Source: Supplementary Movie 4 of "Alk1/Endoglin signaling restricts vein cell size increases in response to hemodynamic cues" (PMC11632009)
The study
The authors image living zebrafish embryos to measure the diameters of the main artery (dorsal aorta) and main vein (posterior cardinal vein), and the shapes and sizes of their endothelial cells. They test how blood flow and the BMP pathway components Endoglin and Alk1 affect these.

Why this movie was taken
It belongs to a set of four time-lapses (Movies 1–4) of the tail vessels in wildtype and endoglin (eng mu130) mutant embryos, used to follow artery and vein diameters hour by hour. The file has no descriptive caption; from the file order this is probably an eng mutant, but genotype is unsure. Single greyscale confocal view, apparently the posterior tail. The signal is a fluorescent endothelial reporter; the exact line is not stated for this movie. The paper names the tail artery, tail vein, caudal plexus and intersegmental vessels in this region. Printed clock 50 to 72 hpf, 23 frames, so about one per hour. Scale bar 20 µm.

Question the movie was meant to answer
Do the diameters of the tail artery and tail vein change over this period, and if so, when and where?

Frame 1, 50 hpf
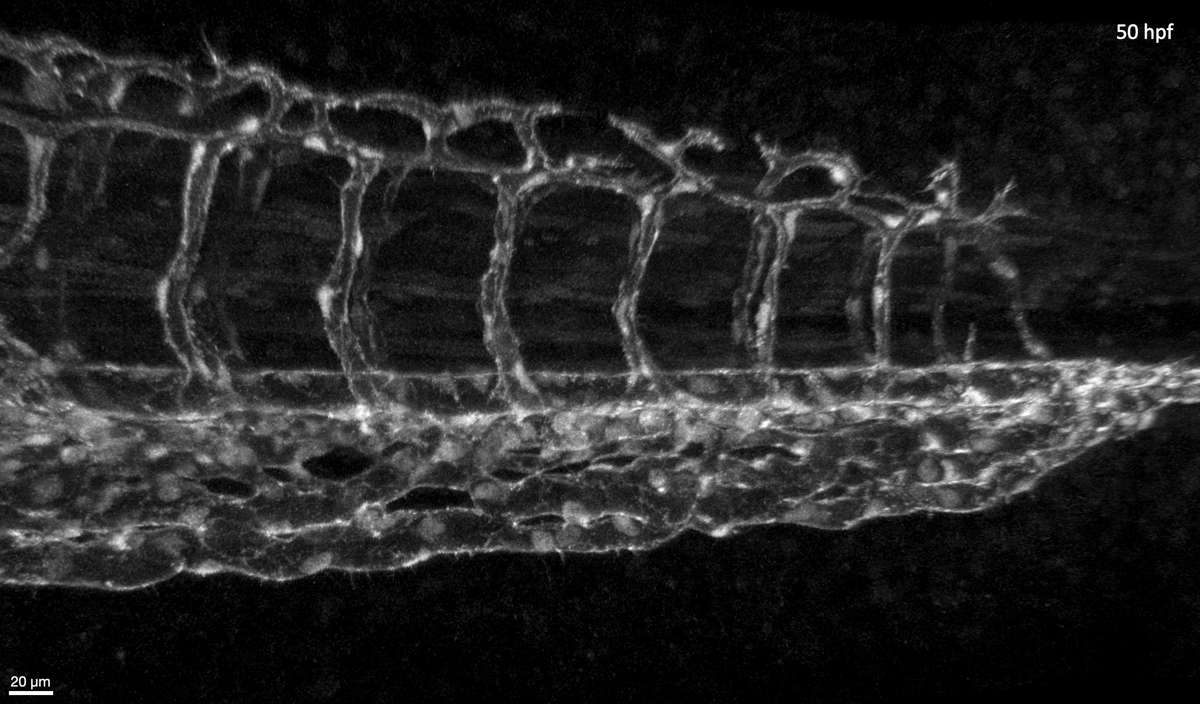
The tail's main circuit is a simple loop: the tail artery carries blood from the heart toward the tail tip, and blood returns through the caudal vein and its plexus. Intersegmental vessels link this axis to the dorsal longitudinal vessel between the muscle blocks. A vessel's bore depends on the number, size and shape of the endothelial cells in its wall. In other work on the zebrafish dorsal aorta, these cells elongate along the flow and the artery narrows between 48 and 72 hpf, whereas without Endoglin the cells grow excessively and the artery widens instead [PMC11392406]. The movie asks whether artery or vein calibre changes over the coming day; this embryo is probably an eng mutant, but that is not confirmed.

At 50 hpf the artery is already a continuous tube with two smooth endothelial walls, roughly 15–17 µm apart and tapering toward the tail tip. Below it, venous endothelium still forms a broad, branched plexus, its channels divided by dark, unlabelled tissue islands and crowded with rounded labelled cells, possibly blood progenitors or endothelial cell bodies. Anterior intersegmental vessels look lumenized, whereas those near the tail tip are thinner, with a short stub on the artery and filopodia on dorsal tips, so angiogenesis continues there. Flow itself is not visible, so perfusion is inferred from open lumens.

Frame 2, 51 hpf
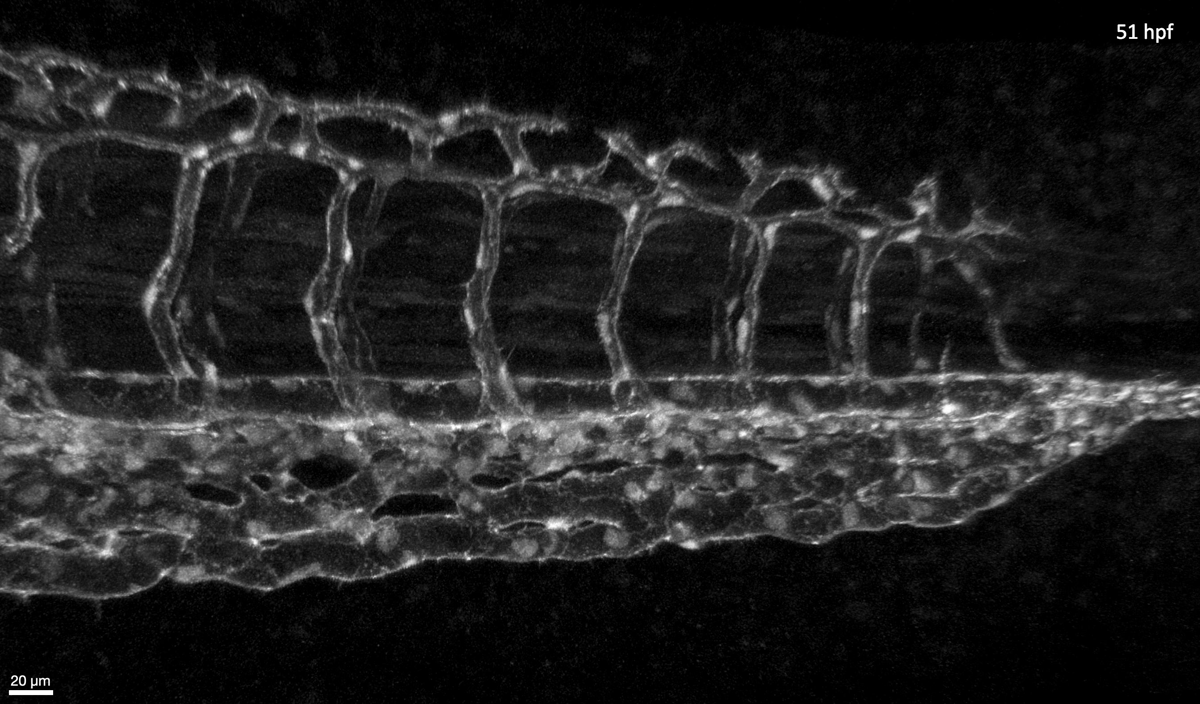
Endothelial cells at the tail tip and along the dorsal vessel are still remodelling, while the main artery holds its calibre. Allowing for a small shift of the whole tail, the artery's walls stay about 15–16 µm apart on average, a little more toward the trunk and less toward the tip, so there is no clear widening or narrowing in this first hour. The plexus also keeps its layout: its larger tissue islands persist, while the rounded cells around them rearrange. An hour is too coarse to tell whether those cells crawled or were carried by flow.

Dorsally, sprouts change shape, and one now appears joined to the vessel beneath it, outlining a more complete loop. This is probably anastomosis, although overlap in the projection could mimic it. In the most posterior intersegmental vessel, the labelled body in the upper segment stretches and shifts toward the dorsal vessel, while fine processes extend at its dorsal end, suggesting that the cell there is elongating and moving dorsally. The short arterial stub persists, thinner, with no visible connection yet.

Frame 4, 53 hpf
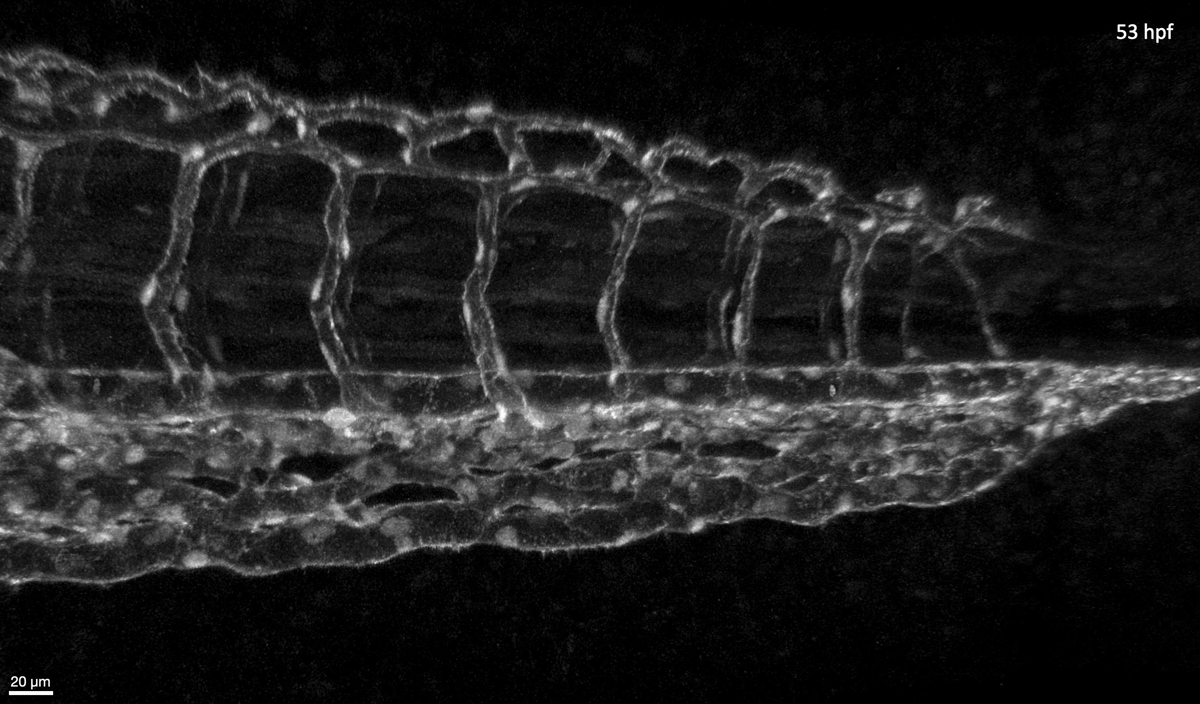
Endothelial cells at the dorsal edge are moving from searching to joining up, while the tail artery keeps its bore at about 16 µm, so there is still no calibre change to explain. Several dorsal sprouts that ended freely at 51 hpf now meet their neighbours, closing loops into a more continuous outer vessel. This supports the earlier reading of anastomosis, though overlap in depth could still mimic some contacts. In the most posterior intersegmental vessel, the labelled body of the upper segment reaches the dorsal vessel at 52 hpf and is no longer separate at 53, so a cell has probably left the shaft to join that vessel; a second body stays at the base.

The short arterial stub shrinks by 52 hpf and is gone by 53 hpf, so it was most likely a transient sprout that retracted without finding a partner.

A small, bright oval body lies free in the posterior artery lumen at 53 hpf, possibly a passing blood cell. In the plexus, the main tissue islands persist but look flatter, and a posterior one is more open. The whole plexus appears a few micrometres shallower, which may be early remodelling or merely a slight tilt of the tail.

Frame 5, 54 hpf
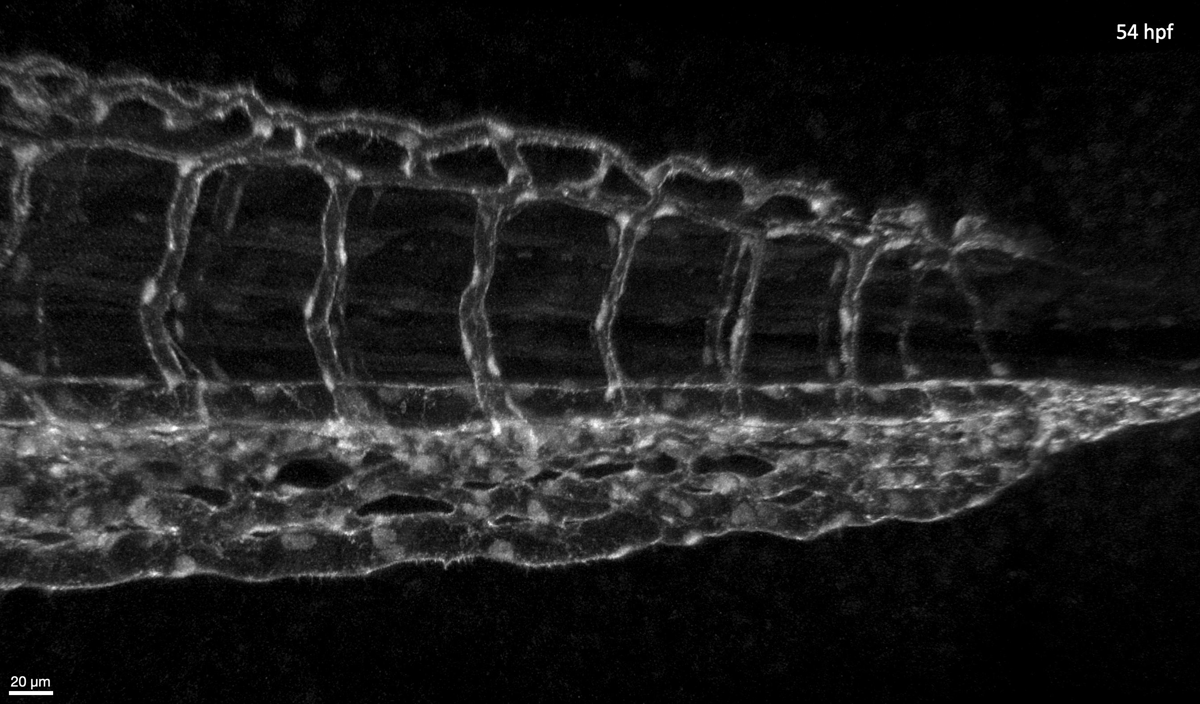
Endothelial cells in the plexus and at the tail tip keep rearranging while the artery holds steady at about 16 µm, so four hours in there is still no calibre change. The whole tail has shifted ventrally, which does not alter the vessels. The plexus's unlabelled tissue islands now look more open, especially the posterior one, so the flattening of islands at 53 hpf was a passing shape change. The plexus itself has not regained its earlier depth and is shallower again by a few micrometres near the tail tip, which favours early remodelling over a brief tilt. Rounded labelled cells again sit in different places among largely persistent channels.

Dorsally, the outer loops persist with smoother outlines, which strengthens the case that the contacts are real anastomoses. At the tip, the leading endothelial cells draw into a smoother arch that tapers caudally, probably as cells elongate along their direction of growth. The two most posterior intersegmental vessels are thin and faint mid-shaft, with labelled bodies still at their bases. Cell redistribution could explain this, but so could a slight change in depth, so regression is not established.

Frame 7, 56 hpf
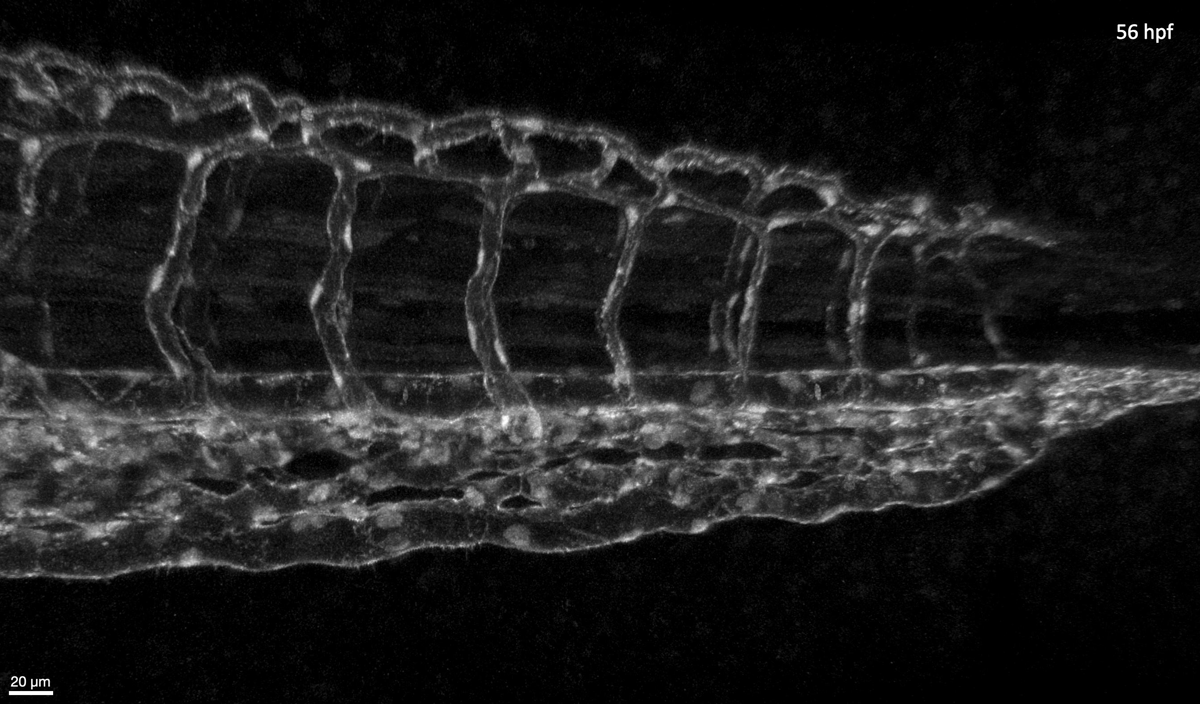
Endothelial cells at the tail tip keep rearranging while the artery stays about 16 µm wide, so six hours in, its calibre is still steady. The clearest change is in the most posterior intersegmental vessel. The compact labelled body at its base stretches into a rod and rises from about 6 to 13 µm above the artery's roof by 56 hpf, probably an endothelial cell elongating and migrating dorsally. This favours cell redistribution as the reason the shaft fades, and cells leaving a vessel is itself one way for it to regress. The upper shaft is still faint, and the neighbouring vessel keeps its body at the base.

At the dorsal tip, the rounded bulge on the leading cluster flattens, consistent with a cell spreading along the sprout, but the front gains little ground once tail drift is allowed for.

The venous plexus keeps its depth. Some tissue islands narrow while a small one opens, so the channels are being reshaped locally without clear overall widening. A few small oval bodies lie free in the artery lumen, again possibly blood cells.

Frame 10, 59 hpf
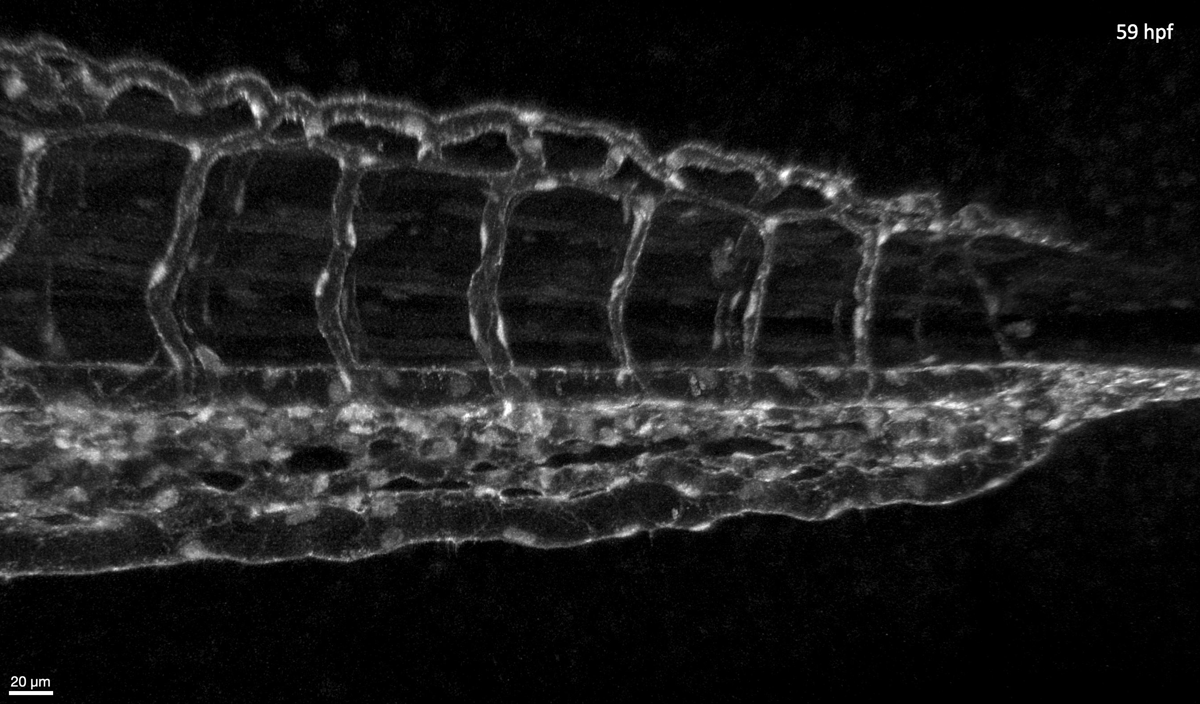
Endothelial cells of the plexus appear to be enlarging its ventral channel at the expense of the surrounding mesh, while the artery stays about 16 µm wide. The small triangular tissue island above that channel flattens hour by hour into a slit, and the channel's upper boundary becomes smoother and sits slightly higher, so the channel deepens by about 2 µm to roughly 22–23 µm. Total plexus depth changes little, so this looks like redistribution of space among channels, probably consolidation into a main tail vein. In wildtype embryos, ventral plexus capillaries likewise merge into the caudal vein by about 60 hpf [PMC8318303].

Near the tail tip, the cell in the most posterior intersegmental vessel climbs to mid-shaft by 57 hpf, about 26 µm above the artery, and stays there to 59, leaving only a thin strand below it. Its neighbour fades and remains unresolved. The leading dorsal sprout advances roughly 10 µm beyond tail drift.

Small oval bodies, some striped, lie free in the artery at 59 hpf, as expected of cells displaced during the scan, so blood is probably moving. From 58 hpf, irregular labelled bodies also appear outside the vessels, beside posterior intersegmental vessels, and occupy different places an hour later. They may be migrating macrophages carrying the reporter, but their identity is unconfirmed.

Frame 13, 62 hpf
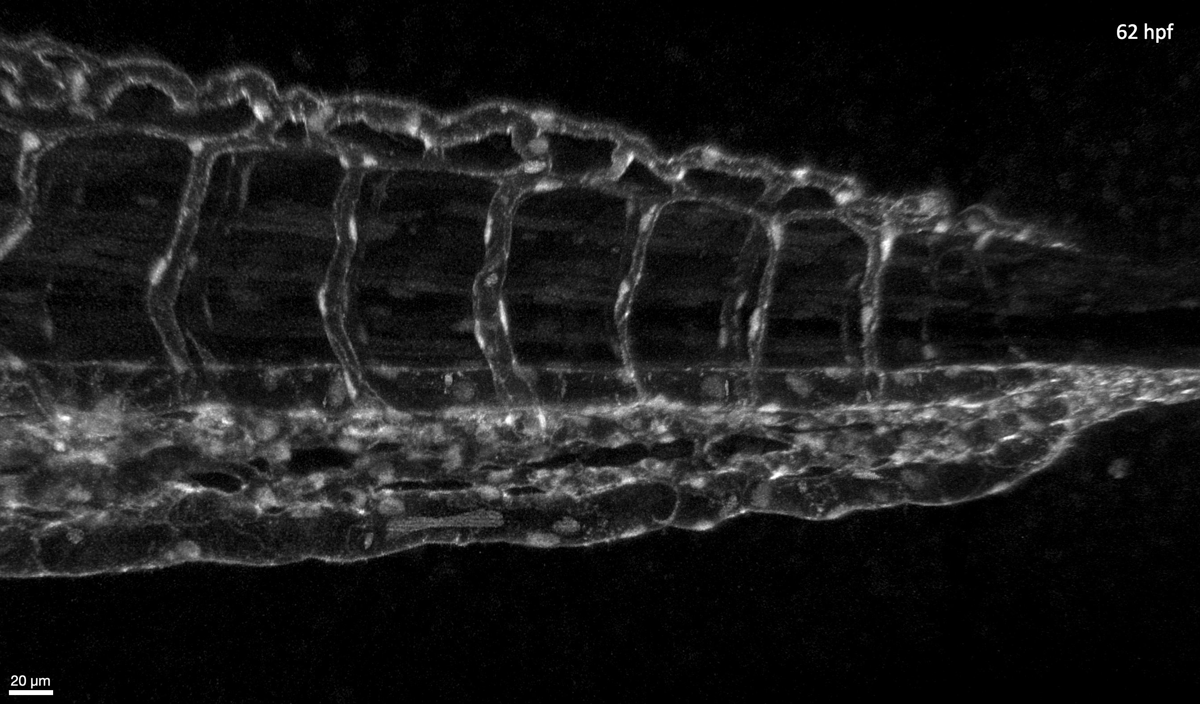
The tail artery probably begins to widen here, from about 16 µm at 59 hpf to 17 µm at 62, a small change but in the same direction in its anterior, middle and posterior parts. The ventral channel now looks like the plexus's main venous route and is also slightly deeper, by roughly 1 µm. The island above it persists only as a slit, supporting consolidation, while a posterior island reopens, so the mesh is still being reshaped rather than simply lost. By 60 hpf, thin curved endothelial borders span the vein. They could be junctions between large, flat wall cells or folds into the lumen. At 62 hpf a labelled body in the vein is drawn into a striped smear about 50 µm long, probably a circulating cell that moved during scanning.

Near the tail tip, the cell in the most posterior intersegmental vessel completes its climb: its body lies 38 µm above the artery at 60 hpf, stretches toward the dorsal vessel at 61 and has reached it at 62. The shaft it leaves behind nearly fades from view, so this vessel is probably regressing as its cells move out. In other work, vessels also regress by endothelial migration into neighbouring segments [PMC4401640].

Outside the vessels, the body near the tail tip lies further caudally at 60 hpf and is gone by 61, strengthening the case for motile cells, possibly macrophages. The leading dorsal sprout has stalled.

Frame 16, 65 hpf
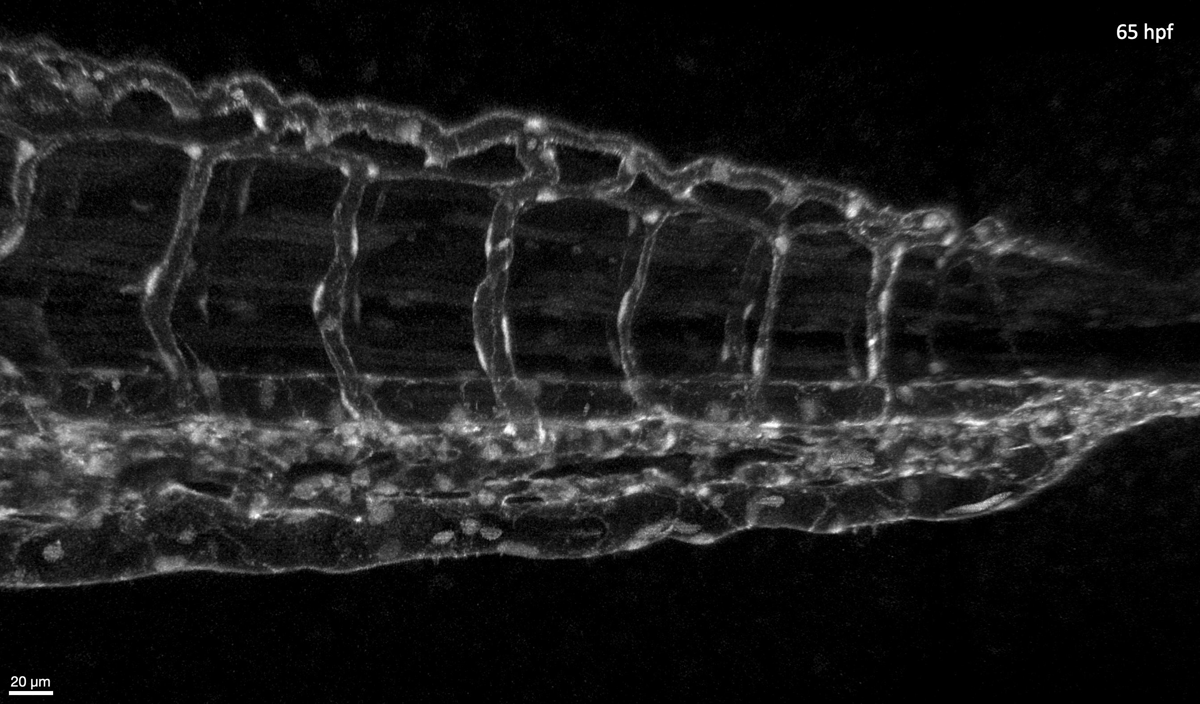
The tail artery keeps widening, to about 18.5 µm at 65 hpf, and the ventral venous channel deepens by another micrometre or so to about 25 µm, so both main vessels are now larger than in the mid-50s. Endothelial cells enlarging or spreading in the wall could do this, as could higher pressure; the movie cannot separate them. In the plexus, the anterior tissue islands shrink toward slits while the central ones persist, consistent with continued channel merging. Striped, oval or stretched cells turn up in new places in the vein each hour, with one along its posterior ventral wall at 65 hpf. This strengthens the case for moving blood cells, though not their speed or direction. Fine borders still outline broad patches of the venous wall, favouring junctions of large, flat cells over folds.

The most posterior intersegmental vessel reappears as a thin strand reaching the artery at 63 hpf, so endothelium has not been lost completely since its cell left. The next well-formed vessel forward shows two separated walls with elongated bodies along them, probably a widening lumen, and one body slides down its lower shaft toward the artery. The leading dorsal sprout regains a little ground.

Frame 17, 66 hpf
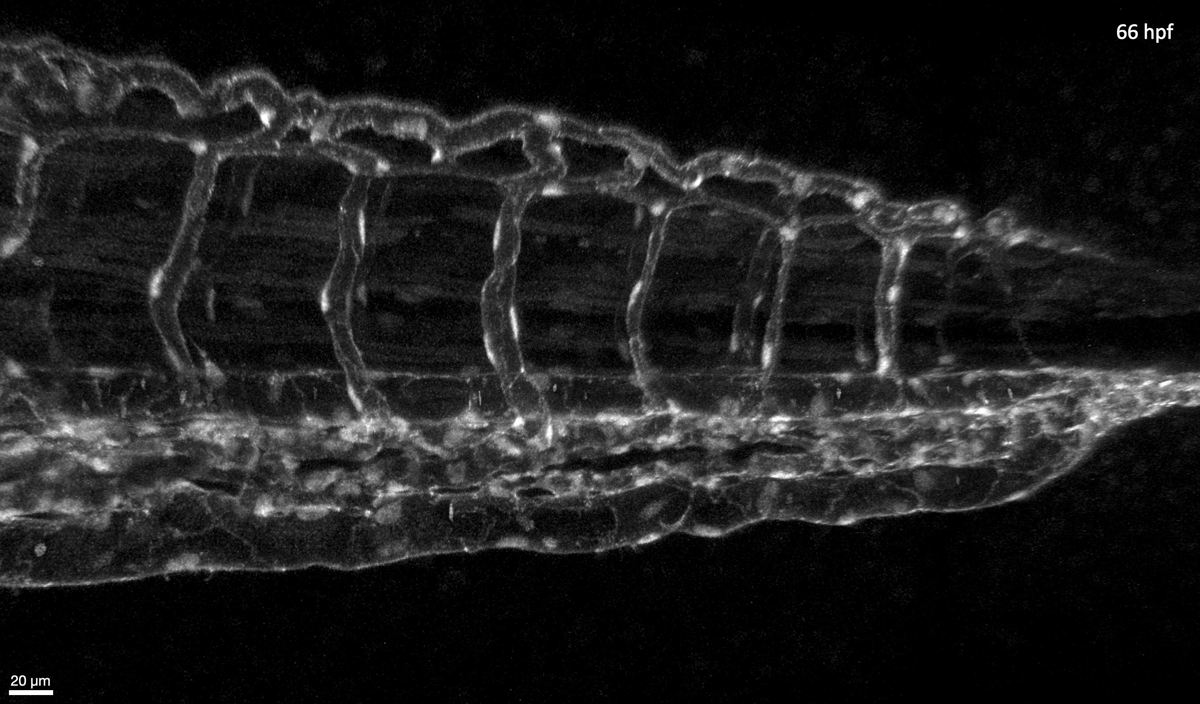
Blood cells probably keep passing through both main vessels while the artery, at about 19 µm, holds the width it has gained. The ventral venous channel keeps its depth. The large striped or stretched cells seen in the vein at 65 hpf, including the one along its posterior ventral wall, are gone, which shows they were transient passengers, not part of the wall. Short, narrow flecks dot the artery lumen, with one or two in the vein. Similar flecks were in the artery at several earlier hours, so they do not signal the start of flow or a rise in its speed; how a moving cell looks depends on when the scan line meets it.

In the posterior well-formed intersegmental vessel, the two walls are more parallel and about 8 µm apart across the vessel, supporting an open lumen, and the bright endothelial body that was sliding down its shaft now sits at the base, just above the artery's roof. This is probably a cell migrating toward the artery. Behind it, thin strands persist. The leading dorsal sprout shows no clear advance.

